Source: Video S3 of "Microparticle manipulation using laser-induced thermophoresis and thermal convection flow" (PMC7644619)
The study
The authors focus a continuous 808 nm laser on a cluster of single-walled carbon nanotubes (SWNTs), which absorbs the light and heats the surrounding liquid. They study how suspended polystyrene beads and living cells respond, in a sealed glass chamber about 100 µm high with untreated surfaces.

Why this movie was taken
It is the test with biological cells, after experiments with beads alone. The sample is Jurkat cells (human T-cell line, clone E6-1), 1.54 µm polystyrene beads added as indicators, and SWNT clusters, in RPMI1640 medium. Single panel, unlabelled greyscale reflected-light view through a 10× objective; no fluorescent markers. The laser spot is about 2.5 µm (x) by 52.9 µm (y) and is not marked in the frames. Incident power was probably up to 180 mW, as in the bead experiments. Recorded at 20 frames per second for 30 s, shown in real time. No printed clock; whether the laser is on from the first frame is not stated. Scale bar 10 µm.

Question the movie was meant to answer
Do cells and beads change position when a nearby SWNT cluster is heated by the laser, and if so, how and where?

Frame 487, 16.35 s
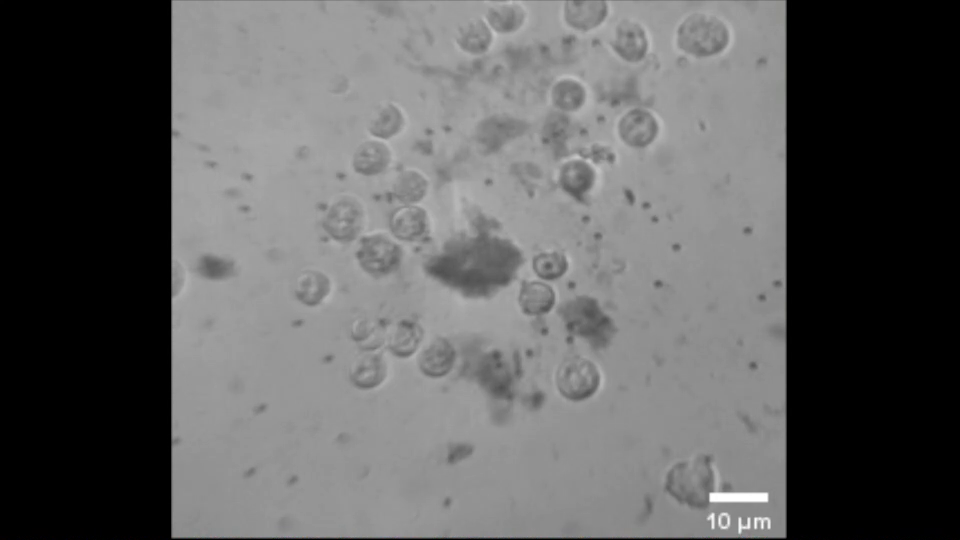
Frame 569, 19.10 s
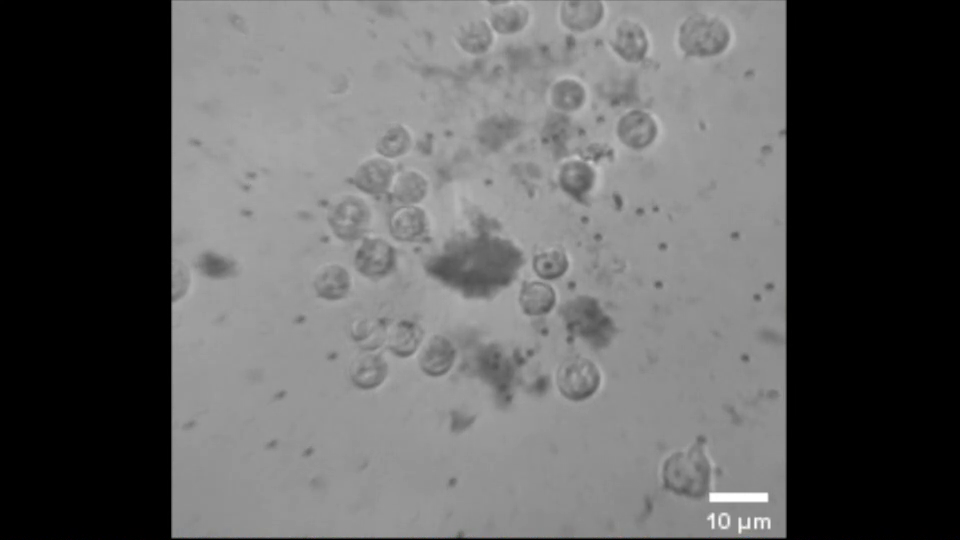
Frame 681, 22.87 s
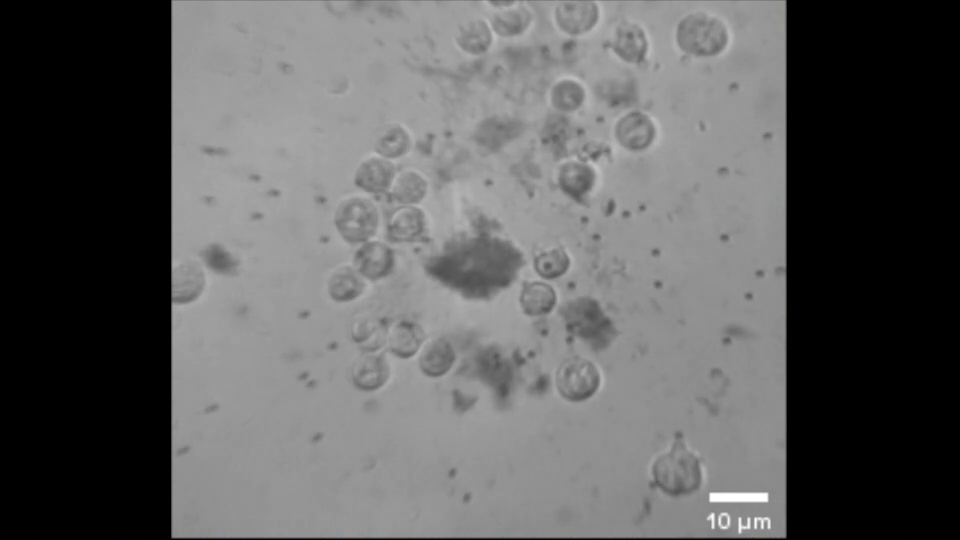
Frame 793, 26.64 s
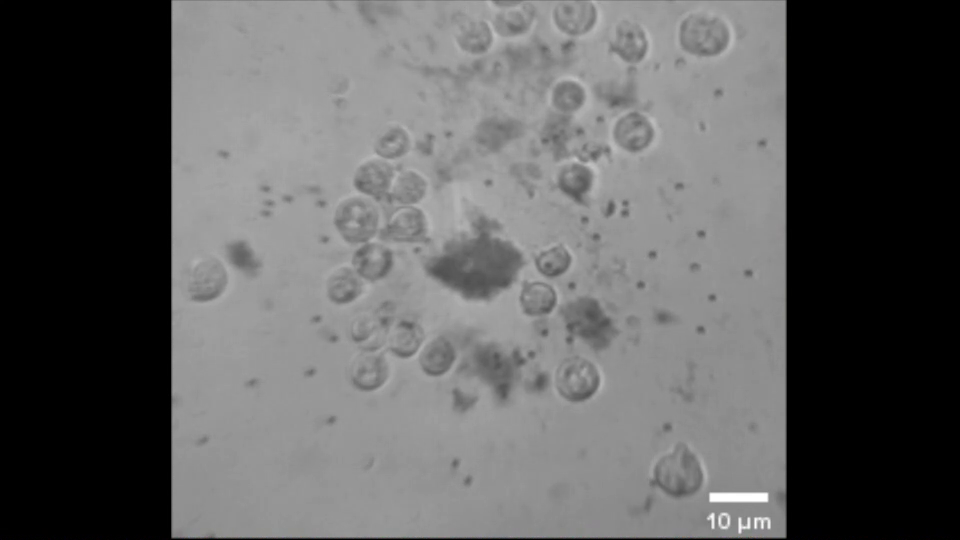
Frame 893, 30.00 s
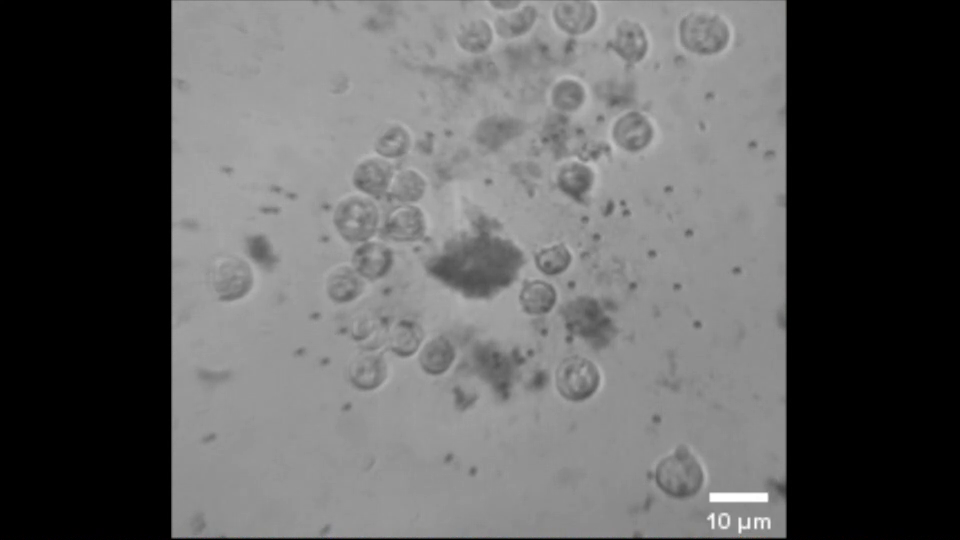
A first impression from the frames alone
A bead apparently crosses the row of halted cells, then stops in open medium short of the heater. Frames: at about 24.9 s a dark bead lies just outside the four-cell group. At 25.7 s a dark spot lies within the outline of the group's outer, upper member, at 26.6 s a fainter object lies on its inner side, and at 27.4 s a distinct dark spot lies in the previously empty medium. It creeps in until about 28.3 s and then hardly moves to 30 s. If this is one bead, it went at roughly 5-7 µm/s over the cell, slowed to 1-2 µm/s and stopped, with no cell in front of it. It may be one of the beads that stopped being resolved at about 24.7 s. Inference: cells do not seal off the inner zone, faster liquid passes above them, and a particle can be arrested about 8 µm from the cluster without blocking by cells. This falls in the halting range of the study's bead-only movie, and supports a local force balance (inflow against outward thermophoresis) or descent and sticking to glass. Identity between sampled frames is not certain.

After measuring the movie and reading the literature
Bead passes over cells, then stops dead
A plastic bead drifting towards a laser-heated speck passed across a cell that had already stopped, came back into focus and then froze about 8 micrometres from the heater, wobbling so little for the last two seconds that it looks stuck to something rather than balanced by opposing flows.

A carbon nanotube cluster heated by a laser draws in liquid along the chamber floor, and with it cells and small beads. The question was whether one bead crossed a cell that had already stopped and then halted in clear liquid.

The decisive tests of the cause are missing: the laser is never turned off and bead height is not measured. What follows separates what is seen from what is inferred.

Seen: the crossing is real. Difference images every four frames show one unbroken object, and the bead can be followed back to 16.6 s. A second bead crossed other cells at 27.7-28.7 s. So, in two cases, halted cells did not seal off the inner zone. The first bead moved at 3.3 µm/s on approach and 7.7 µm/s over the cell, and was out of focus in the gap beyond before sharpening. Passing above the cell is the natural reading. The speed is weaker evidence than it looks: the bead was already accelerating, and converging inflow alone would predict about 5.4 µm/s there.

Seen: the bead paused, hopped about 1 µm, and froze 8.2 µm from the cluster edge. For two seconds its mean squared displacement at half a second was 0.012 µm². The same bead gave 0.15-0.48 µm² in 10 of 10 earlier windows, and 8 of 8 mobile beads in the same frames exceeded 0.04 µm². Simulated beads held only by inflow against outward thermophoresis almost never stayed so still: at most 1 of 1500 runs in any of 15 conditions.

Inferred: this bead stuck to the glass or to deposit beside the cluster. Force balance may have slowed it first, but does not explain the freeze.

The bead-only movie gives mixed support. There, 40 of 57 spots 10-20 µm from the centre were motionless, against 7 of 47 beyond 25 µm. But of beads seen to travel at least 10 µm into the ring, only 7 of 27 were clearly pinned and 8 were clearly mobile, and 6 of 55 apparently stilled tracks later shifted. The ring is a mixture, as the paper's text says.

The paper reports the stopping distance and suspects substrate attraction for some immobilised beads, unverified; all five figures and the supplement were checked. It does not describe beads passing over cells or measure residual motion. The nearest other work opened, on a heated film, has particles that keep vibrating. This is a tidy example of known behaviour, with one caution: stopping positions, used there to derive thermophoretic mobility, may partly record sticking.

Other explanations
1) Force balance alone holds it: for, 8.2 µm lies in the paper's 5-13 µm range and it slowed on approach; against, stillness along both axes, pause-hop-freeze and the simulation; about 12%. 2) Two beads, or a spot already present: against, continuous difference images; 2%. 3) It went under or between cells: against, dark spot within the cell outline, defocus just beyond, fast passage; no height measurement, so about 10%. 4) Speed-up due only to converging inflow, not to lift over the cell: for, 1/r scaling explains most of it; against, 7.7 exceeds the predicted 5.4 µm/s, and 42 other moving tracks at 20-30 µm had medians of at most 2.6 µm/s (biased low, since the linker loses fast or blurred beads). Open, about 40% for the speed alone. 5) Caught on the faint mottled deposit near (390,280): not separable from bare glass. 6) Compression artefact: about 5%.

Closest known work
Nearest opened: PMC7644619 (source): same stopping distance and same suspicion of sticking; left as new are 2 bead crossings over halted cells and a measurement of stillness. PMC5113121 (passages opened): 1.5 µm polystyrene spheres and cells gathered by convection and thermophoresis over an electrically heated film; topmost particles keep vibrating and exchanging; differs in piling up on the heater and in the absence of crossing. Search abstracts only, not opened: PMC5662569, PMC11510549 (bubble printing fixing colloids on glass), PMC11636517 (review). No searched abstract described beads riding over arrested cells.

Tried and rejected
Spot already present or from another direction: rejected. Vanishing at 24.7 s: overlap with a slower bead. A forward tracker jumped to a neighbour at 23.2 s; replaced by global linking and backward tracking. S3 pinned fraction by distance is contaminated by cells and SWNT texture and does not fall off cleanly (16 of 39 still at 30-60 µm): not used. S1 threshold check: 33, 42, 49 of 59 pinned at 10-20 µm against 5, 8, 11 of 48 beyond 25 µm for thresholds 0.015, 0.02, 0.03 µm². The earlier idea that most beads arriving in the S1 ring become pinned is withdrawn (7 of 27). The earlier 31 mobile-to-still tracks were selected for ending still, so they carry no rate; withdrawn as support. S1 bar is 56 px against 57.5 assumed, so S1 distances are about 3% low; S1 time lag assumes the same playback rate as S3. Laser-off, 3D tracking and passivated glass cannot be tested here.

